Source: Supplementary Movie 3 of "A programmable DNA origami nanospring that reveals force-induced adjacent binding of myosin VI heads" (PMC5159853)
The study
The authors build a coil-shaped spring from DNA origami (a "nanospring") that applies force to single motor proteins, and use it with fluorescence imaging to study how human myosin VI, an actin-based motor, behaves under load.

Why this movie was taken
It compares two motors directly. One end of a nanospring is attached to a single DNA-linked myosin V dimer and the other end to a single myosin VI dimer, on actin filaments fixed to a coated coverslip (purified proteins, no cells; actin not shown). The spring is about 300 nm long at rest, with a contour length of about 1.1 µm. Dyes on the spring ends mark the motors: Cy3 for myosin VI (dark green) and ATTO647N for myosin V (red); where the aligned channels overlap, colours mix towards yellow or orange. The corresponding figure used 2 mM ATP plus 100 µM ADP. Dual-colour TIRF microscopy, 10 frames per second, played at real speed; no scale bar or clock seen in the frames supplied. Identification rests on the caption and file order; the yellowish display colour leaves some doubt.

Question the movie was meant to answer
How do a single myosin V and a single myosin VI behave when linked to each other through a spring on actin?

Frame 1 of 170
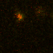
Two motors that walk in opposite directions on actin are tied together here, so each one's progress becomes the other's load. Myosin V and myosin VI are two-headed dimers that move hand over hand, with ATP binding releasing the rear head and ADP release pacing the cycle. From other work, myosin V walks toward the barbed end in roughly 36 nm steps, while myosin VI walks toward the pointed end with more variable steps. If both bind one filament, or suitably oriented neighbours, they should stretch the DNA nanospring until one stalls, steps backward or lets go. The spring's extension then reports the tension both feel. The added ADP probably prolongs the strongly bound state of the heads, helping them hold under load.

At this moment the pair appears close together and the spring probably near its resting length: the Cy3 signal marking myosin VI and the ATTO647N signal marking myosin V overlap in one compact, slightly elongated patch. A 300 nm spring is close to the resolution limit, so this overlap fits low tension but cannot measure it. Nor can one frame show whether both motors are bound or walking. A fainter dual-labelled patch nearby may be another spring. Separation of the two markers would be the sign of pulling.

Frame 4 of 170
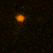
The spring has probably just landed, with at least one motor catching actin. Within one frame, about 0.1 s, the myosin VI and myosin V signals brighten together in nearly the same place, changing from a faint, ragged patch to a compact spot that stays bright. Because TIRF lights only a thin layer at the glass, a spring diffusing freely would look dim and smeared, while a head bound strongly to actin would hold both dyes in that layer. A blink or focus change is less likely to explain the steadier, rounder spot, but isn't excluded.

That revises my first reading: the early elongation was probably blurred motion rather than spring shape, and the neighbouring faint patch, gone by the next frame, was probably not a bound spring.

The markers still overlap, so no stretching is resolved. The spot's slight shift by the current frame could be a first step or just tethered wobble.

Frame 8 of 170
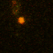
The bound pair is holding on to actin and may have begun to creep along it, with both motors still close together. Over 0.4 s the joint myosin VI and myosin V spot stays bright and shifts in mostly one direction, by about a quarter of its own width. If the spot is diffraction-limited, that is very roughly 100 nm, or a few myosin V steps. Myosin V could be walking while myosin VI trails on a slack spring, but tethered wobble remains possible. Myosin VI signal along one edge comes and goes, so it isn't evidence of separation.

A dim, ragged cloud, richer in the myosin V dye at first, appears near the pair, moves, fades, and a similar one with both dyes shows up on another side of the pair. Such jumps between frames are far too large for walking; these are probably unbound springs diffusing past the glass. Their contrast with the steady spot supports the landing interpretation.

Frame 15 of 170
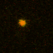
The linked pair has probably kept walking, with myosin V the likelier driver and myosin VI carried along on a slack spring. Over 0.7 s the joint spot advances by about a third of its width, very roughly 100 to 150 nm. It stays put at first, shifts slightly, hovers, then shifts again in the last 0.1 s. Pauses between advances would suit myosin V, whose rear head must release ADP and bind ATP before each step, and the added ADP should lengthen those waits. Individual steps aren't resolved, though, and the last shift still needs to persist to rule out wobble. Myosin VI stepping alone would also look similar while the spring is loose.

The myosin VI signal shows more around the rim, often on the trailing side but finally on the leading side too, so relative dye brightness probably explains it better than stretching. The two markers still travel together, giving no sign yet of opposing pull. The diffuse cloud leaves within 0.3 s, as an unbound spring would.

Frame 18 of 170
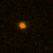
Myosin V now looks to be walking steadily with myosin VI as passive cargo. The joint spot keeps advancing without swinging back, so the last shift persisted and tethered wobble becomes less likely. It covers slightly more than a third of its width in 0.3 s, about twice the earlier pace, with most of the travel in the first 0.2 s and little in the last 0.1 s.

If the spot is diffraction-limited, the pair moves at very roughly 400 nm/s, or about three or four 36 nm steps. That is close to unloaded myosin V speeds in other work and faster than usually reported for myosin VI, which strengthens the case for myosin V as driver, though the scale is uncertain.

The myosin VI fringe swaps sides across the path, so it shows no stretching. Had myosin VI stayed anchored where the pair landed, its marker should by now lag behind; its heads are therefore probably detached or holding only briefly, leaving the spring slack.

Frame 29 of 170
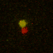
Myosin VI has probably now caught actin behind the moving pair, and the two motors have begun to pull apart. The pair first travels a little further together for 0.2 s and pauses. The myosin VI signal then jumps back by about a third of a spot width within 0.2 s, very roughly 140 nm, and gains only a little more afterwards, while myosin V, after a brief hold, carries on in its original direction.

At very roughly 700 nm/s the jump is several times faster than myosin VI walks in other work, for example about 130 nm/s on scaffolds carrying two of them (PMC4377546). Stepping alone is therefore unlikely: myosin VI was probably swinging on the slack spring and bound at a site further back. Its compact signal then stays behind rather than swinging forward again, which favours binding. The direction fits a pointed-end-directed motor pulling against barbed-end-directed myosin V.

After the jump, myosin V supplies most of the widening by walking, leaving the markers about one spot width apart, very roughly 400 nm centre to centre. That only modestly exceeds the spring's resting length. The gap opens more slowly toward the end; rising tension may explain this, though ADP-lengthened waits would look similar. My passive-cargo reading holds only until this reversal.

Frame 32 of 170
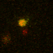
Myosin V has probably just lost its grip, letting the stretched spring recoil toward myosin VI. For the first 0.2 s the tug continues: the separation widens from about one spot width, reaching about 1.3 widths by the current frame if the faint remnant marks myosin V's last position (very roughly 500 nm, below the spring's contour length). Both motors contribute. Myosin V gains slightly more, but myosin VI also moves its own way by about an eighth of a width, very roughly 50 nm, so it is probably stepping toward the pointed end against the pull rather than only holding.

In the last 0.1 s, the myosin V marker dims sharply at its forward position and appears strongly over myosin VI. Backward walking would be far too slow; a detachment partway through the exposure would record myosin V in both places. Blinking or bleaching could explain the dimming but not the gain at myosin VI. A second spring landing there is less likely, though a diffuse dual-labelled cloud nearby shows unbound springs are around. Loss of the forward remnant next would support release.

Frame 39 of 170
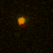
Myosin V did lose its grip, then appears to have caught actin again, stepped forward and let go a second time, while myosin VI held on. The forward remnant vanishes within 0.1 s and both markers stay together for about 0.2 s, which supports the release. Myosin V then reappears ahead in its original direction. It probably landed there, since the first offset opens within one frame, and it gains a little more over the next 0.3 s, as stepping would. In the last 0.1 s its marker returns over myosin VI, leaving only a faint trace ahead.

Myosin VI never snaps forward. Its marker creeps the other way by about a quarter of a spot width, very roughly 100 nm in 0.7 s, consistent with slow pointed-end stepping.

The second separation peaks near half a spot width, probably around 200 nm. That is below the spring's resting length, so high tension need not explain this release; brief, incomplete attachment is plausible.

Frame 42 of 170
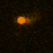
Myosin VI is probably still holding the pair on actin by itself, with myosin V not yet re-engaged and the spring slack. The faint myosin V trace ahead is gone within 0.1 s, which supports the second release, and for the full 0.3 s both markers overlap with no net travel beyond frame-to-frame flicker. If both motors had let go, the pair should have diffused away. The myosin VI fringe appears on different sides of the spot and is then hidden as the myosin V signal brightens, so it shows no steady pull. A brief rest for myosin VI is plausible, since its own steps are slow and the added ADP lengthens its waits, but myosin V bound close by without stepping would look the same.

The dual-labelled haze that appears beside the pair in the last 0.1 s is off the line of their earlier separation, and is much dimmer than a bound motor. It is probably an unbound spring drifting past, and may add to the spot's brightening.

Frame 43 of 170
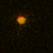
Myosin VI probably still anchors the pair, while myosin V is probably swinging, or touching actin, a little behind it on a slack spring. In this 0.1 s the myosin VI marker stays in place, but the myosin V marker shifts to the side away from its usual walking direction, with a myosin VI fringe left on roughly the opposite side. The offset is about a fifth of a spot width, perhaps 70 to 90 nm, or two myosin V steps. That is larger than the offsets of the preceding few frames, and it opened within a single frame in the wrong direction for myosin V's own stepping, so a swing of the unbound motor or a landing behind myosin VI explains it better than walking. If myosin V has really bound there, it should next walk forward past myosin VI.

The haze beside the pair is gone after a single frame, which supports an unbound spring drifting past. The spot's slight dimming fits losing that extra light, so the previous brightening needn't reflect a change in the motors.

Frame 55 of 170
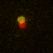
Myosin V has probably re-engaged actin and is now walking away from a myosin VI that holds its place. For about 0.2 s its marker stays slightly behind myosin VI, so the earlier offset was not single-frame flicker, and then slides back into overlap. It may have landed behind and walked forward past its partner, though a swinging, unbound motor would look much the same. The myosin V dye also darkens for a single frame and recovers in the same place, so it can blink without the motor moving away.

The myosin V signal then emerges ahead and advances along one line for about 0.8 s, reaching roughly two-thirds of a spot width from myosin VI. The gradual opening suits repeated stepping better than the earlier sudden landing ahead. It works out at very roughly 300 nm/s, like the average of the pair's first run. The lack of clear slowing suggests little load: a gap of very roughly 260 nm is near the spring's resting length, so this run probably took up slack. Myosin VI shifts only slightly in its own direction, near flicker, as expected of a bound motor acting as anchor. Resistance should become noticeable if the gap widens further.

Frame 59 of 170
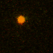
Myosin V has probably lost its grip a third time and recoiled to myosin VI, which again stays bound. For 0.3 s before this, myosin V gains only about a tenth of a spot width, roughly half its earlier pace. The gap reaches about 0.8 spot width, very roughly 300 nm, near the spring's resting length, so slack is probably running out and tension may be starting to slow its steps. An ADP-lengthened wait would look similar over so short a time.

The myosin V marker then appears over myosin VI while still visible ahead, and 0.1 s later the forward signal is gone. A release partway through an exposure, as in the first recoil, fits this sequence; backward walking would be too slow. The forward spot still looks bright during the split, but the signal is saturated, so a partial loss would be largely hidden. A second spring remains a weaker possibility.

Myosin VI shifts only within flicker, so it is the better anchor here. This separation is smaller than the first, so release doesn't seem to need one fixed extension.

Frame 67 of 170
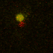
Myosin V has probably rebound close to myosin VI within about 0.1 s of its third release, and the two motors are walking apart again. The myosin V marker leaves the joint spot gradually, as stepping would, rather than reappearing ahead in one large jump. It gains about half a spot width in 0.8 s, very roughly 180 nm, slower than its previous run.

This time myosin VI supplies more than a third of the widening. Its marker retreats by about 0.3 spot width, very roughly 110 nm, mostly between 0.1 and 0.7 s. Any pull from myosin V would drag it the other way, so active pointed-end stepping is the best reading, and the average of about 140 nm/s is close to that of scaffolds driven by two myosin VI motors (about 130 nm/s, PMC4377546). "Anchor" alone undersells it.

The gap reaches about 0.9 spot width, again just beyond resting length, so tension is probably only beginning to build. The separated myosin V signal is weaker and uneven, but without a matching gain over myosin VI this looks more like dye blinking or bleaching than another release.

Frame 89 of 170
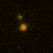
Myosin VI has probably now lost the tug of war, recoiling to a myosin V that keeps its hold, the reverse of the three earlier releases. For about 0.7 s myosin V still gains ground, opening the gap to about 1.2 spot widths, very roughly 480 nm. Both motors then stay nearly in place for about 1.4 s, the longest stretch yet with the spring extended. Myosin VI barely moves after its last small gain, so the two are probably near stall, with spring tension opposing forward steps; ADP-lengthened waits may contribute and help the heads hold on.

In the last 0.1 s, the myosin VI marker collapses from full brightness to a remnant at its old site and appears strongly over myosin V. Detachment partway through that exposure fits best, though a second spring landing there with bleaching at the old site isn't excluded. Myosin V doesn't recoil; its marker instead sits about 60 nm further forward, which one or two quick steps or relief of the strain on its lever arms could produce once the load was gone.

Myosin V's marker almost vanishes twice early on, then returns on the same forward track, which supports blinking. Myosin VI is therefore a strong anchor, but not an unbreakable one.

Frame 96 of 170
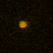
Myosin VI has probably rebound actin close to myosin V and taken over as the holder, while myosin V catches only briefly and lets go again. The old myosin VI remnant disappears within 0.1 s, supporting the release, and both markers overlap. Over the whole 0.7 s the myosin VI marker moves back in its own direction by about a third of a spot width, very roughly 140 nm, a little in the first frame and then steadily. After that first shift, which may include a rebinding further back, the pace suits pointed-end stepping on a slack spring.

Myosin V stays on the opposite side, then appears about 0.6 spot width ahead of myosin VI. About half of that offset opens within 0.1 s, faster than its earlier walking, so it probably landed there or was swinging free. Its marker returns over myosin VI by the following frame, leaving a faint trace that then vanishes, while myosin VI keeps creeping the other way. At roughly 200 to 250 nm, below resting length, little tension is expected, so weak attachment explains this loss better than force.

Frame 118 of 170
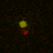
Myosin V has re-engaged actin and walked away from a myosin VI that keeps its hold, stretching the spring back nearly to where the last tug stalled. Its marker emerges gradually from the joint spot and gains about two-thirds of a spot width in the first 1.1 s, very roughly 230 nm/s, which suits repeated stepping. As the gap passes the spring's resting length it slows to well under half that pace for about 0.6 s, then moves ahead by roughly an eighth of a width within 0.1 s, perhaps one or two steps, and nearly stops. The gap is then just over one width, very roughly 430 nm. This slowing fits rising tension, though ADP-lengthened waits could add pauses.

Myosin VI shows no net movement beyond flicker. Because it stays put even while the spring is slack, load alone can't explain its stillness; long nucleotide waits or occasional backward steps are plausible. No recoil is seen so far, so both motors are probably bound. Myosin V's forward signal varies in brightness, probably from dye fluctuation.

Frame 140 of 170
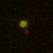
The two motors are probably locked in a nearly stalled tug of war, both gripping actin with the spring stretched between them. Over 2.2 s, longer than the earlier standoff, the gap grows only slightly, from about 1.1 to 1.2 spot widths (very roughly 430 to 480 nm). Myosin V supplies that gain, about 50 nm or one or two steps, mostly in the first 1.3 s; myosin VI shows no net movement beyond flicker. No recoil is seen.

Ordinary ADP-lengthened waits are now a weaker explanation: at its recent pace in the same nucleotide mix, myosin V would have taken about 14 steps. Tension probably blocks most forward stepping, or forward and backward steps cancel unseen. For myosin VI, other work proposes that its leading head can let go spontaneously and rebind beside the other head without moving the tail, which would suit holding still under load (PMC3601099). The spring is still only about half its contour length, so its force may be modest; a filament end or obstacle, invisible here, could also stop myosin V.

Myosin V's signal dims sharply more than once and partly recovers at the same site, without a matching gain over myosin VI. That suggests dye fluctuation rather than release.

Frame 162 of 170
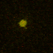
Myosin VI has probably broken the standoff with a single advance, after which both motors stall again at slightly higher tension. About 0.3 s in, the myosin VI marker shifts its own way by a little under a tenth of a spot width within 0.1 s, very roughly 30 nm, the size of one forward step, and stays there. Myosin V shows no lasting advance, so myosin VI supplies most of the widening, which brings the gap to about 1.3 spot widths, very roughly 520 nm. The wider gap then holds for more than a second, so the change looks real. The earlier plateau was therefore not an absolute stall, and myosin VI can still step against a stretched spring.

Myosin V's marker then dims abruptly in place, flickers at the same site and vanishes by the current frame. Earlier releases strengthened that signal over myosin VI; here there is no such gain, so bleaching or blinking is likelier than recoil. Release with the dye already dark remains possible. Myosin VI stays put, so it is probably still bound, but whether myosin V is can no longer be read.

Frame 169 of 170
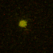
The standoff probably outlasts the dimming: myosin VI keeps its grip, and myosin V is likely still bound ahead with the spring stretched. Over 0.7 s the myosin VI marker shows no net movement beyond flicker. A very weak myosin V signal recurs about 1.2 to 1.5 spot widths away, near where that motor last stalled. Each glimpse is barely above background, but scattered noise or passing springs should not keep favouring one place.

This softens my last note, since myosin V's attachment can still be partly read. Dye blinking or partial bleaching explains the loss better than recoil, because the myosin V signal over myosin VI shows no lasting gain.

The spread of the faint signal is too uncertain to show stepping. As the movie closes, neither motor has clearly won: earlier releases by both argue against one fixed victor, though myosin V let go more often and myosin VI usually held.

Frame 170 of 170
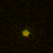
Myosin VI has probably lost its grip after about five seconds of standoff, and the stretched spring has pulled it to a myosin V that still holds actin. Within 0.1 s the whole myosin VI signal jumps about 1.2 spot widths, very roughly 500 nm, along the line of the tug, leaving no remnant behind. It stops where the weak myosin V signal had lingered, and some myosin V signal now lies within the same spot.

That strengthens the reading that myosin V's dye had dimmed while its heads stayed bound. Myosin VI's jump is backward relative to its own walking direction and far too fast for stepping. A whole pair drifting free would be unlikely to stop there and look so compact, though with no later frame its hold cannot be confirmed.

My last note called the contest open; myosin V probably won this round, and myosin VI has now given way twice, both times after long stalls.

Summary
Myosin V and myosin VI walk opposite ways on actin, so the nanospring turns each motor's steps into load on the other. A pair probably landed by 0.3 s, then moved as one spot, most likely with myosin V carrying a loosely held myosin VI. At about 2.0 to 2.2 s myosin VI jumped back, too fast for stepping, and probably caught actin; the two then pulled apart until the spring was just past its resting length (2.8 s). Myosin V then probably let go and recoiled at about 3.1, 3.8, 5.8 and 9.4 s, rebinding each time, while myosin VI held and often crept its own way. Myosin VI gave way at about 8.8 s, after roughly 1.4 s near stall, and quickly re-engaged. After 9.4 s myosin V walked out again, slowing as the gap grew, and the pair stood off for about five seconds at very roughly 430 to 520 nm. Myosin V gained a step or two early in that standoff and myosin VI about one step at 14.2 s. Myosin V's dye faded from about 15.5 s. In the final 0.1 s (16.9 s) myosin VI jumped to myosin V's last position, probably another release.

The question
The movie answers this partly. Linked through the spring, the motors pull apart, stall and recoil repeatedly. Myosin V makes the faster advances, at very roughly 200 to 300 nm/s while the spring is slack, and slips more often (frames 29–32, 36–39, 55–59, 94–96). Myosin VI behaves mostly as a strong anchor, but it also walks, at very roughly 150 nm/s, when it moves (frames 29–39 and 60–67), and it lost after both long stalls (frames 88–89 and 169–170). Neither motor therefore dominates throughout. Stall forces quoted elsewhere, about 3 pN for myosin V and 2 pN for myosin VI (PMC4377546), would favour myosin V in a sustained pull. Most single steps, actin polarity and force are not resolved. Distances come from the size of a diffraction-limited spot and could be as much as a third too small. Late dye loss hides myosin V. This is one pair, so it shows what can happen, not how often. The marker assignment also rests on the caption.

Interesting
First, release doesn't follow one extension. Myosin V let go at gaps from very roughly 200 to 500 nm, yet later held for seconds at 430 to 520 nm. Binding quality, such as one head versus two, may matter as much as tension. A model of myosin V also predicts that moderate backward load slows its unbinding (PMC7211485), which would fit slips at low tension and long holds when stretched. Moderately sure; test with many pairs, calibrated springs and varied ADP.

Second, the loser usually re-engages within a second or so, close to its partner. The spring probably keeps it near actin, so detachment need not end the contest. Fairly sure that separation resumes, less sure where binding occurs; test by measuring rebinding times with springs of different length.

Third, the pair ends more than two spot widths from its start, in myosin V's direction, despite myosin VI winning more single rounds. The early shared run and myosin VI's few large recoils outweigh its slow retreats, so counting releases may mispredict net transport. The displacement is clear, but one pair can't show a rule; test with many pairs on polarity-marked actin.

